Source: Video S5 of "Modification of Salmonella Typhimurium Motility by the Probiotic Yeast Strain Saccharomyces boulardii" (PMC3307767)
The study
The authors infect cultures of the human colonic cell line T84 with Salmonella enterica serovar Typhimurium, film the bacteria by time-lapse video microscopy, and track individual bacteria by hand (MTrackJ in ImageJ) to measure the speed and shape of their paths. They test whether a probiotic yeast, Saccharomyces boulardii, or inert beads of 6.4 µm diameter, affect bacterial movement and invasion of the cells.

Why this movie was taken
It is the bacteria-alone condition of a set of three (bacteria alone, with yeast, with beads). Wild-type strain SL1344, grown without shaking to preserve flagella, was added to sub-confluent, exponentially growing T84 cells; no yeast or beads were added. Recorded 30 min after infection, at 37°C, by phase contrast with a 40× objective; there is no fluorescent marker. Only bacteria in the plane of focus were tracked. Single panel. The methods give a frame interval below 0.1 s, but the exact value for this movie is not stated and no clock is printed. Scale bar 10 µm.

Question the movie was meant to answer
How do the bacteria move around the T84 cells, in speed and in path shape, when no yeast or beads are present?

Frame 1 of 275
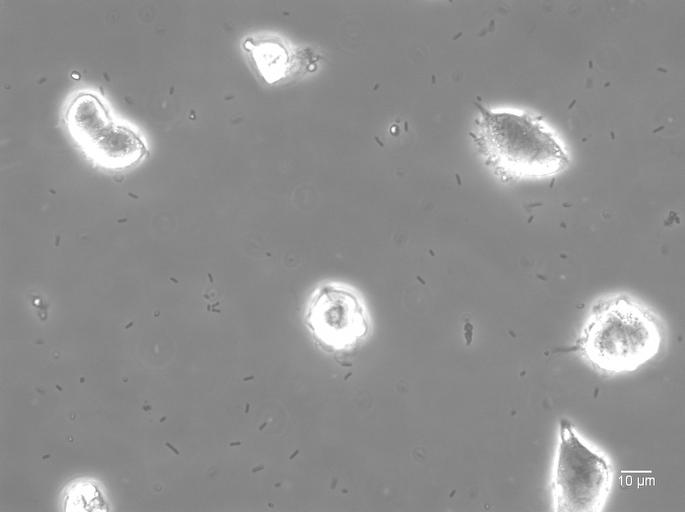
Two partners share this dish: isolated human colonic T84 cells attached to the substrate, and wild-type *Salmonella* suspended in the medium or lying on the substrate between them. From other work, each bacterium is driven by several flagella that rotate as a bundle during a run and come apart during a tumble, which reorients the cell. Near a solid surface, hydrodynamic drag holds swimmers close and bends their runs into arcs, so they scan the surface until they meet an obstacle such as a host cell. Contact lets the type III secretion system inject effectors that ruffle the host membrane and drive uptake. This movie probes the search stage, giving the speed and path shape of bacteria without yeast or beads.

Thirty minutes into infection, most bacteria are single rods a few micrometres long, pointing in all directions; a longer one is probably close to dividing. Some are blurred or ringed because they lie above or below the focal plane, so the population occupies depth. Small clusters also lie between the cells, and rods line the margin of a spread, spindle-shaped T84 cell, suggesting adhesion. The T84 cells range from rounded to spread, and one two-lobed pair may be finishing division. Flagella are unresolved, and one frame cannot separate swimmers from stuck bacteria.

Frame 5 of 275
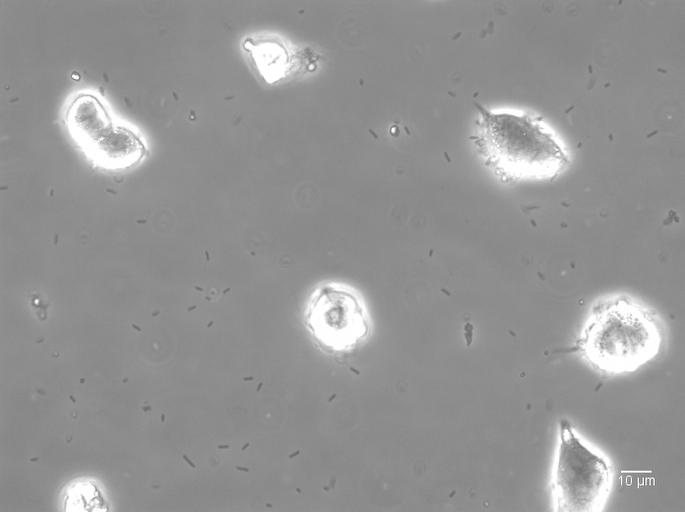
The population splits into swimmers and bacteria that stay put, answering what a single frame could not. Several rods travel along their own long axis in different directions at about 2 µm per frame, so flagellar propulsion, not flow, must drive them. With a frame interval below 0.1 s, that would exceed 20 µm/s if no frames were skipped. The swimmer to the left of the spindle-shaped T84 cell covers about 8 µm almost straight, as expected within one run, and the long, probably predivisional rod near the lower left T84 cell also swims.

Other rods barely advance. One below the spindle-shaped cell shortens to a dot and then lengthens with a different tilt, while its centre shifts by only about 1.5 µm. It could be tumbling, swimming slowly with a large wobble, or held loosely; four frames cannot say. The rods along that cell's margin and the small clumps keep their places, supporting adhesion. The T84 cells do not change, as expected, since ruffling takes far longer.

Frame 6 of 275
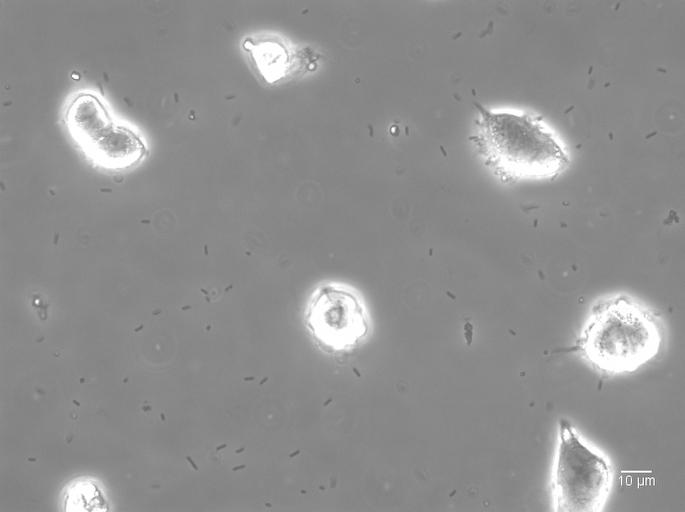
In one frame the swimmers keep their headings while several slow rods turn, as expected if runs and reorientations happen side by side. The swimmer left of the spindle-shaped T84 cell extends its nearly straight run by about 2 µm along its axis, so its flagellar bundle is probably intact. A rod to the right of the central round cell covers a similar distance the opposite way, which again argues against flow.

The two rods flanking the small bright particle swing toward parallel. The right one stays put, while the left one shifts by just over 1 µm. The rod just below the spindle-shaped cell turns again, by roughly 35°, while its centre moves about 0.7 µm. In so short a time that turn is probably too much for Brownian rotation alone, which favours working flagella, either in a tumble or in a slow swim with a strongly wobbling body. One step cannot separate these. The rods on that cell's margin remain in place.

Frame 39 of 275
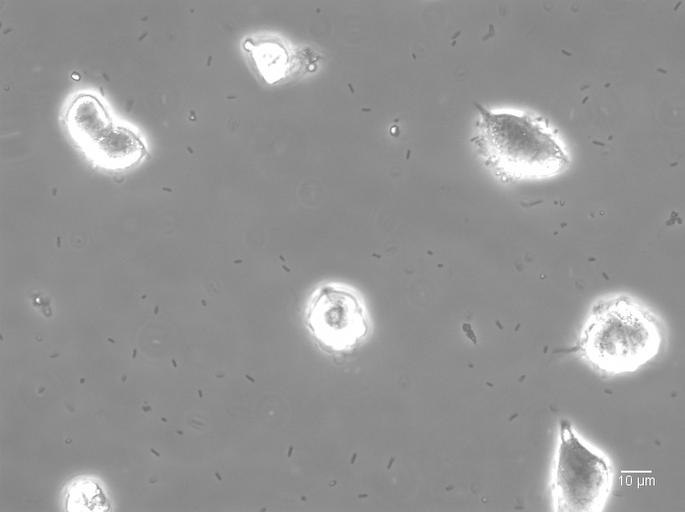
Swimming sorts itself into distinct gaits as the tracks lengthen. Between the two-lobed T84 pair and the central round cell, one rod swims a smooth half circle, some 60 µm at about 1.9 µm per frame, turning clockwise in this view. Just to the right of the spindle-shaped cell, a rod covers about 17 µm in 33 frames, keeping its long axis along its path as its heading turns smoothly. Arcs without an abrupt reorientation fit swimming close to the substrate. The second rod's roughly 0.5 µm per frame perhaps reflects weaker propulsion or closer wall drag.

The rod just below the spindle-shaped cell proves to be neither held nor tumbling. It advances about 23 µm along a nearly straight line, at roughly 0.7 µm per frame, while its body swings through large angles almost every frame. A flagellar bundle pushing off axis makes the body wobble in *Salmonella* (PMC6126814), so probably a badly aligned bundle makes this cell swim slowly.

The clump to the right of the central round cell swings gradually by about 30° in place, probably held at one point. The two rods beside the bright particle have left their places. The T84 cells show no clear ruffling.

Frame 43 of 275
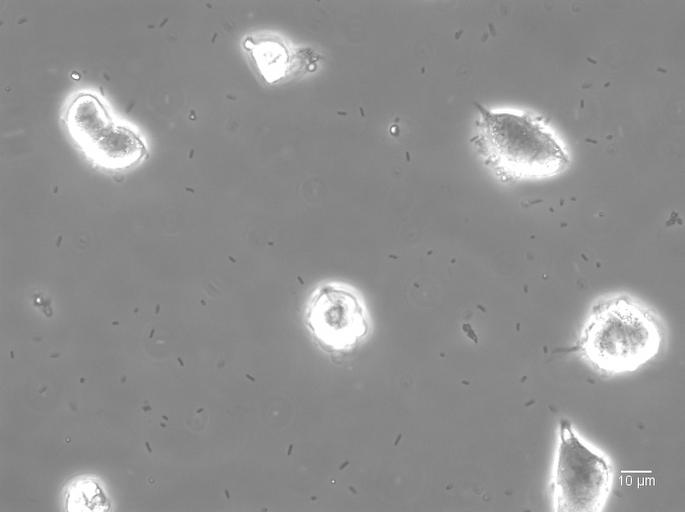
Fast runs dominate this short interval, and an encounter between two bacteria shows that contact need not stop or turn a swimmer. Just above the round T84 cell on the right, a rod swimming at about 2.4 µm per frame meets the slow, wobbling rod that came from below the spindle-shaped cell. Their outlines form a V, then the swimmer continues on nearly its old heading. The wobbler also keeps its slow course, swinging its body while moving about 3 µm. Both could have brushed past each other, or crossed at slightly different depths, since neither path is clearly deflected.

Nearby, one rod below the spindle-shaped cell and another passing the held clump run almost straight for 7–8 µm, in keeping with intact flagellar bundles. Neighbours advance only 0.5–1 µm per frame, so speed varies even within one small area. A rod beside the round cell's thin process stays put, probably attached to the substrate or to the process. The T84 cells do not visibly change.

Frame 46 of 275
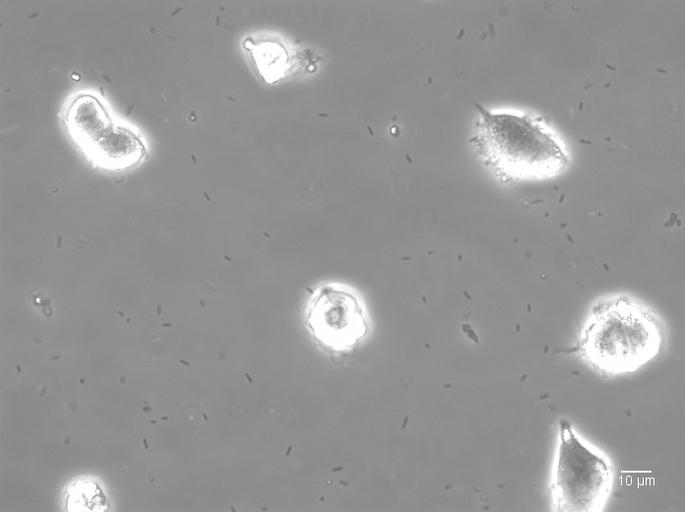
The fast swimmers keep up runs of about 2 µm per frame in several directions, so none of those I followed reorients sharply. The rod beside the held clump advances about 6 µm while its body tilts back and forth about its path. In other work, a rotating flagellar bundle makes the cell body counter-rotate and wobble this way, so this is probably a running cell rather than one starting to tumble.

Above the round T84 cell on the right, the two rods that met now separate to roughly 15 µm. The fast one runs nearly straight toward the spindle-shaped cell, while the wobbler adds under 1 µm per frame on its own course, so their contact left no lasting attachment. Below the spindle-shaped T84 cell, another swimmer passes close to a held, pivoting rod and heads on toward the host cell, but contact is not yet visible. Another bacterium, just above the lower left T84 cell, changes from a ring to a short rod in place, so it probably tilts from end-on while held at one pole. The T84 cells do not visibly change.

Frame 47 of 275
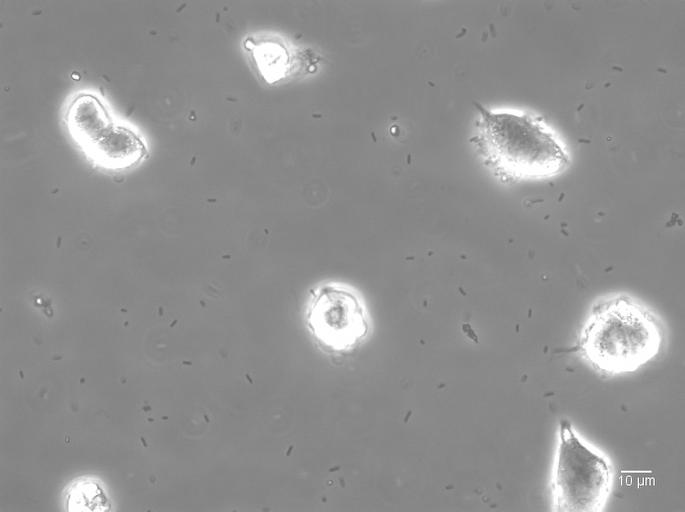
In a single frame, flagellar swimming carries rods about 2 µm each, while tethered neighbours stay within a few hundred nanometres, so the swimming and held groups remain distinct. Around the round T84 cell on the right, one rod passes just beneath the host cell along its own long axis, another crosses above the tip of the T84 cell below it, and a third swims away from the spindle-shaped cell. Their different headings again rule out flow.

Below the spindle-shaped cell, the swimmer that earlier met the wobbler covers about 2.5 µm and draws up close beside a held rod. Whether they touch is unclear. Above the round cell, the wobbler's body swings by very roughly 80° while its centre moves about 1 µm. Because it has done this throughout without losing its direction, the swing is better read as wobble than as a single tumble.

The bacterium above the lower left T84 cell tilts again in place and looks partly ringed, supporting attachment near one pole. The host cells do not visibly change.

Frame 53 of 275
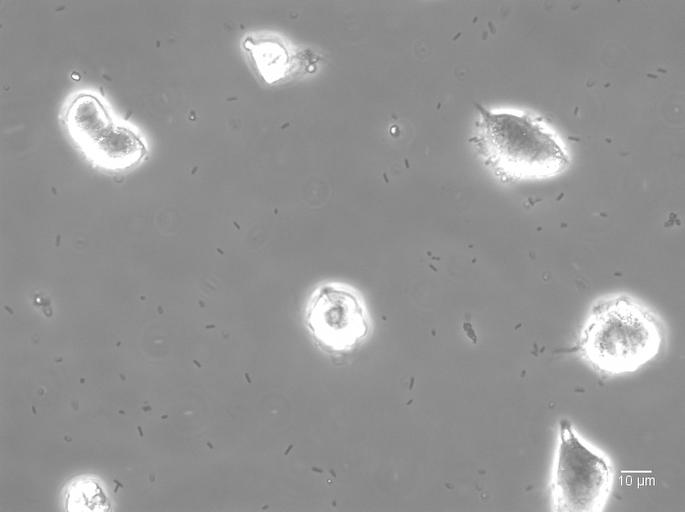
Two runs converge on the thin process of the right-hand round T84 cell, so swimming is now bringing *Salmonella* to a host structure. One rod descends about 12 µm, roughly 2 µm per frame along its own axis. The rod that passed beneath the cell covers a similar distance, and both end beside the rod already held there. Chance crossing of near-surface runs could explain this, as could hydrodynamic trapping by the process. Adhesion needs more than one frame of contact, so capture is unproven.

Below the spindle-shaped cell, the swimmer that drew beside a held rod moves on about 15 µm while that rod stays behind. It then reaches a second held bacterium, a slanted rod with one end out of focus just beneath the host, so the first approach did not stop it. Beside the lower left T84 cell, two rods newly form a T, probably a passing encounter: one has just come out from the host's rim. The bacterium above that cell keeps tilting in place, consistent with tethering. The T84 cells show no ruffling.

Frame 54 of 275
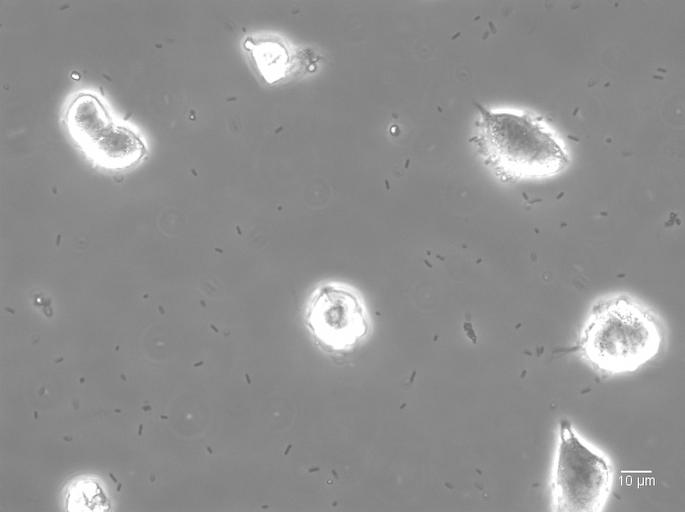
The encounters that formed one frame ago mostly come apart again, so contact between swimmers, or with a held neighbour, remains brief. Beside the lower left T84 cell, the T breaks up: one rod swims off about 2.5 µm roughly along its axis, while the other shifts about 1 µm. That supports a passing encounter rather than adhesion. Below the spindle-shaped cell, the swimmer that met the slanted rod moves on by over 2 µm toward the host cell, leaving that rod behind.

At the thin process of the right-hand round T84 cell, outcomes differ. One rod, probably the one that passed beneath the cell, continues about 2 µm away from the host, so arrival there did not capture it. Two upright rods remain side by side just off the tip, probably the descending swimmer and the held rod. One frame cannot show whether the newcomer has attached. The T84 cells do not visibly change.

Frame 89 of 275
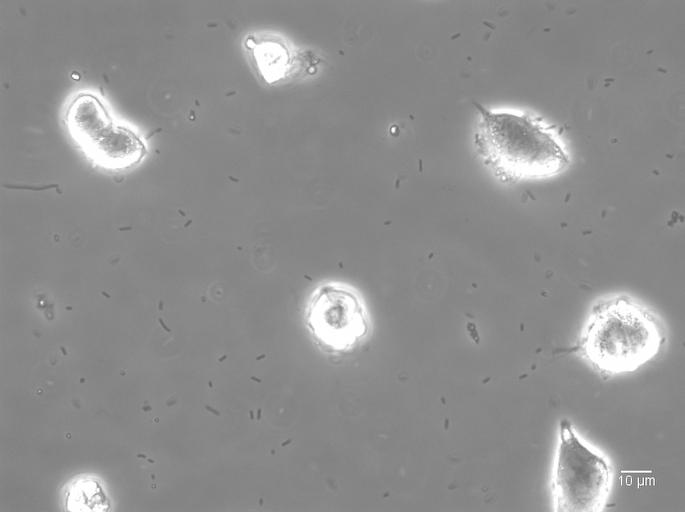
Near-surface swimming shows its fullest form as one rod, between the two-lobed T84 pair and the central round cell, closes a complete clockwise loop. It holds about 1.9 µm per frame on a circle some 24 µm in radius, with no visible stop or tumble, so it has been searching the same patch again. Below the two-lobed pair, a filament enters from outside the view, with about 18 µm showing so far. It advances under 1 µm per frame roughly along its axis, so it is probably self-propelled, and may be a bacterium that grew without dividing or an unseparated chain. A shorter, curved and probably predivisional rod covers about 34 µm in the last 18 frames at about 2 µm per frame, so extra length alone need not slow swimming.

On the two-lobed pair, a rod shifts some 9 µm along the host margin at only about 0.3 µm per frame, suggesting weak, mobile contact rather than firm docking. At the right-hand round cell's process, one of the upright pair has gone, while one rod stays held just off the tip. The bacterium above the lower left T84 cell remains held, now end-on as a ring. The T84 cells show no clear ruffling.

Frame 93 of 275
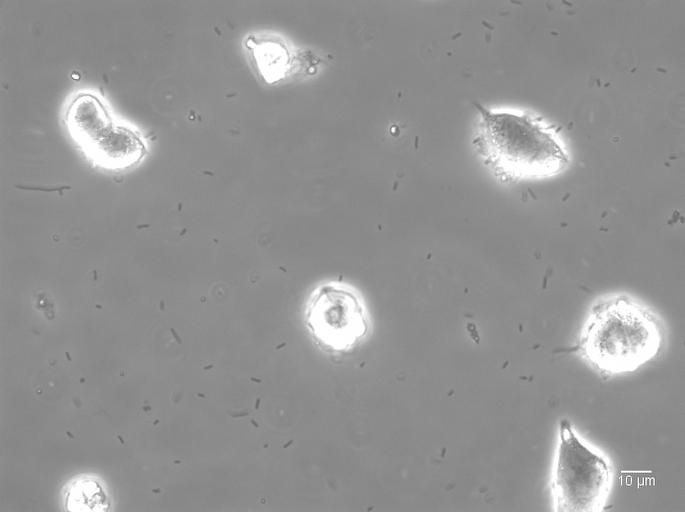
Swimming brings the filamentous bacterium fully into view, and its body now measures about 18 µm from end to end. It moves along its axis by about 0.9 µm per frame, so the slow, steady pace noted earlier holds and probably reflects its own flagella. The curved, probably predivisional rod also advances, but now straightens and covers only about 5 µm in four frames, so even one bacterium varies its speed. Below the right-hand round T84 cell, an ordinary rod runs almost straight for about 7 µm, at nearly 2 µm per frame, toward the host's thin process without reaching it.

To the upper left of that cell, a short, blurred bacterium lengthens into a clear rod and then moves about 4 µm away from the host, probably levelling out from a tilt before swimming. By contrast, the bacterium above the lower left T84 cell swings from a ring to a rod in place, again supporting polar tethering. The rods on the spindle-shaped cell hold their positions, and no T84 cell visibly ruffles.

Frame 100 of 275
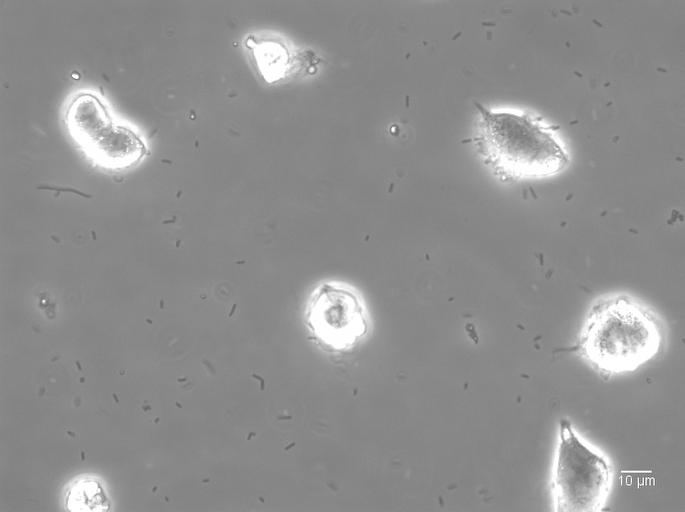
Swimming carries the filamentous bacterium another 7 µm in seven frames, and its nearly unchanged pace of about 1 µm per frame strengthens the case for its own propulsion. Its front part slants by about 20° from its rear, but earlier in this interval the front slanted the other way. A stiff, bent body rolling about its long axis as its flagella turn would do this; a flexible joint between unseparated cells remains possible.

At the left margin of the spindle-shaped T84 cell, a rod swings until it points outward from the host, holds that pose briefly, and then slides outward by roughly 3 µm to come clear of the margin. The contact was therefore reversible, and the outward pose may have been the start of its departure.

Near the tip of the right-hand round cell's process, a visiting rod draws within a few micrometres of the rod held about 5 µm off the tip. The bacterium above the lower left T84 cell keeps its place, and no host cell visibly ruffles, so swimming and reversible contact still dominate.

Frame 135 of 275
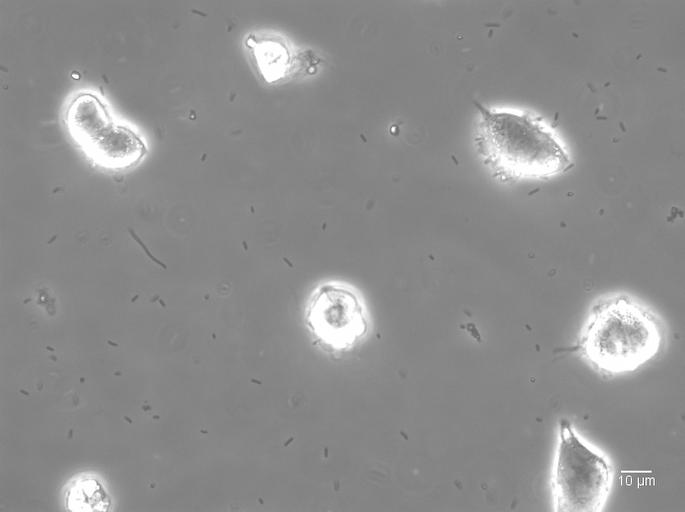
Swimming brings one rod to a host and lets it scan the margin. Below the spindle-shaped T84 cell, a rod climbs about 20 µm, at roughly 1.1 µm per frame, passes two held rods and meets the lower margin. It then slides along that margin at about 0.6–0.7 µm per frame until it reaches the cell's tip. In other work, *Salmonella* swims along host surfaces this way, and no more than 1–2% of its stops there led to docking (PMC3406100). At the left margin, the outward-pointing rod goes on to about 7 µm from the host, turning as it goes.

The filamentous bacterium travels another 34 µm, still near 0.97 µm per frame, while its heading turns smoothly by about 35°. Its bend flips from one side to the other almost every frame, by about 15° each way. That fits a stiff, bent body rolling against its flagella. The circling rod crosses the filament's leading tip, and both keep their courses.

Near the right-hand round cell's process, the held rod keeps its place about 5 µm short of the tip. No T84 cell visibly ruffles.

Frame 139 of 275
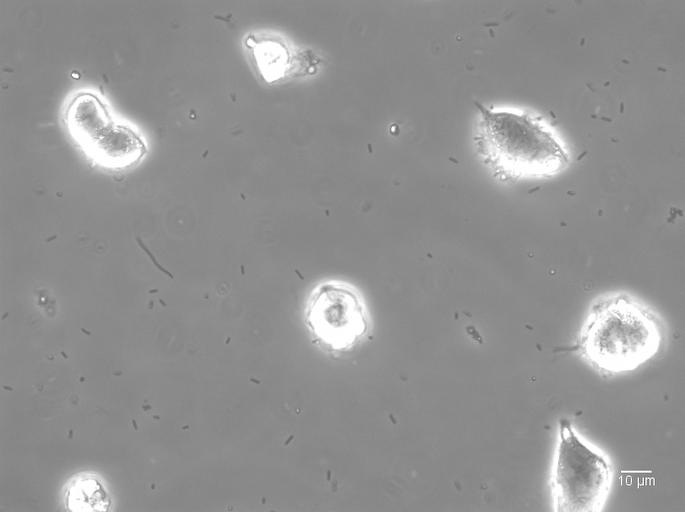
Swimming takes a rod away from a host while neighbouring bacteria stay held, so touching a T84 cell still does not commit *Salmonella* to staying. At the lower right tip of the spindle-shaped cell, the rod that had been sliding along the margin swims off along its own axis, covering about 6 µm in four frames. Leaving the host roughly doubles its pace, as expected if drag or weak adhesion at the margin had slowed it. A second rod just below that cell keeps its place, and one to the lower left pivots by very roughly 20–30° with almost no travel, probably tethered.

Beside the held clump, a dot-like bacterium moves about 4 µm away and lengthens into a rod, probably levelling out from a tilt. Another rod swims about 5 µm toward the central round T84 cell but stops short of clear contact.

The two rods held off the right-hand cell's process keep their places, favouring attachment to the substrate. The filament keeps its pace of about 1 µm per frame, and no T84 cell visibly ruffles.

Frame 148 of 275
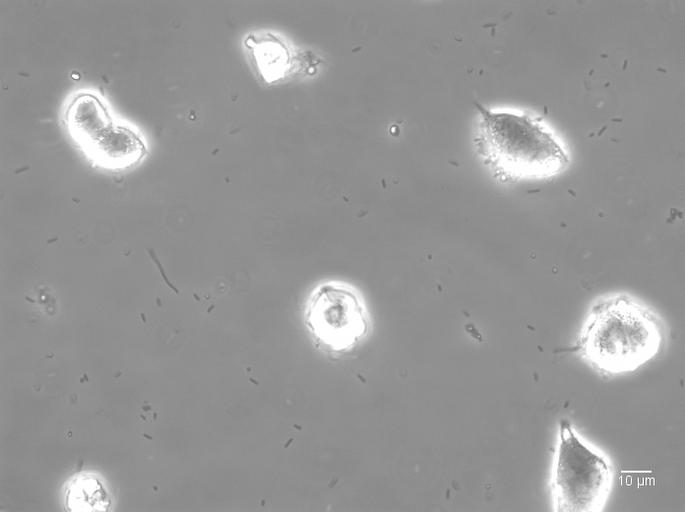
Swimming brings a fresh encounter that slows the filamentous bacterium. An ordinary rod swims across the filament's leading tip and for a few frames looks like a sideways hook on it, then moves on. During this contact the filament drops from about 0.9 to about 0.4 µm per frame, so it covers only about 5 µm in nine frames. Steric or hydrodynamic interference is the simplest explanation, though a partial loss of flagellar coordination could coincide.

At the central round T84 cell, a rod swims end-first into the upper left margin and is lost in its bright halo, so docking and passage over or under the cell cannot be told apart. At the lower left T84 cell, a rod emerges from the upper rim and moves outward from its first visible frame, so it is leaving the host or passing it. Just above, the long-held bacterium shortens from a rod to a ring in place, again consistent with tethering near one pole.

The rod that left the spindle-shaped cell swims on for about 10 µm, while rods below that host and near the right-hand cell's process remain held. No T84 cell visibly ruffles.

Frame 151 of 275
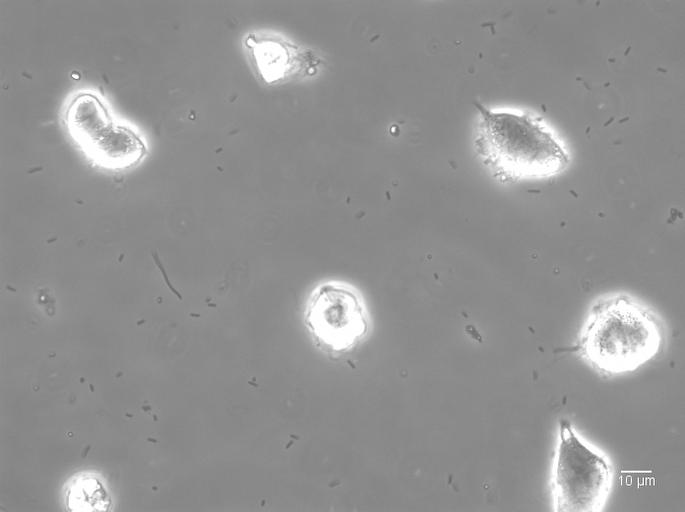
Swimming ends one host contact and begins another approach. The rod that came out from the rim of the lower left T84 cell is now about 5 µm farther out, a displacement along its own axis at roughly 1.5 µm per frame. It did not dock at this rim. The bacterium held above it stays end-on as a ring, so tethering there persists.

Meanwhile, a rod swims about 5 µm toward the lower margin of the central round T84 cell, stopping just short of clear contact. Between these two cells, a slower swimmer nearly meets another rod, too recently to judge the outcome.

The filament still moves only about 0.6 µm per frame, so its slowing outlasts its encounter with the crossing rod. Just above the lower right T84 cell's tip, a rod shortens to a dot and lengthens almost in place, probably pivoting on one held pole. The T84 cells do not visibly change.

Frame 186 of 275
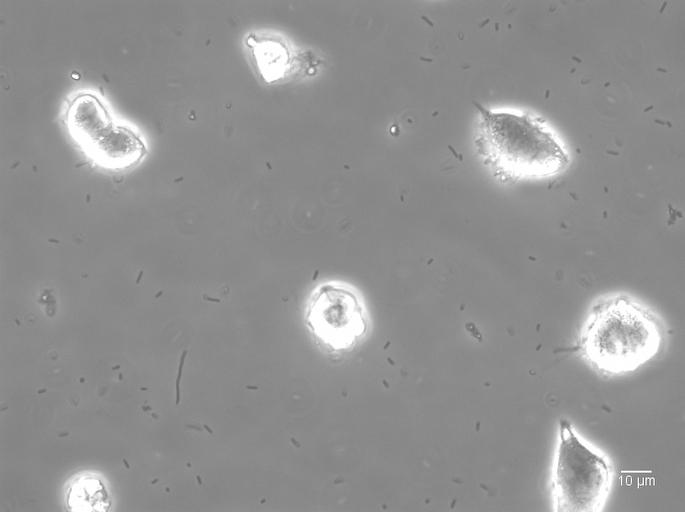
Swimming near the substrate shows its curved signature clearly here. Between the two-lobed T84 pair and the central round cell, what appears to be one rod draws an arc of almost 40 µm in 23 frames, about 1.6 µm per frame. Its long axis turns with its path through roughly 70°, with no tumble-like jerk. A slower neighbour, at about 0.5 µm per frame, curves in the same sense, and so does the circling rod, which has now gone round almost two and a half times. That shared handedness fits wall drag on a cell body and flagellar bundle rotating in opposite directions, which bends *E. coli* into circles beside a wall (PMC4438609).

The filament also turns that way, by about 40° over 34 µm, while regaining nearly 1 µm per frame. Its slowdown was therefore temporary, arguing against firm tip attachment or lasting loss of propulsion.

At the central round T84 cell, a rod leaves the upper left margin and swims about 11 µm outward in 12 frames, so contact or a near pass again ends without capture. Rods near the right-hand cell's process stay held, and no T84 cell visibly ruffles.

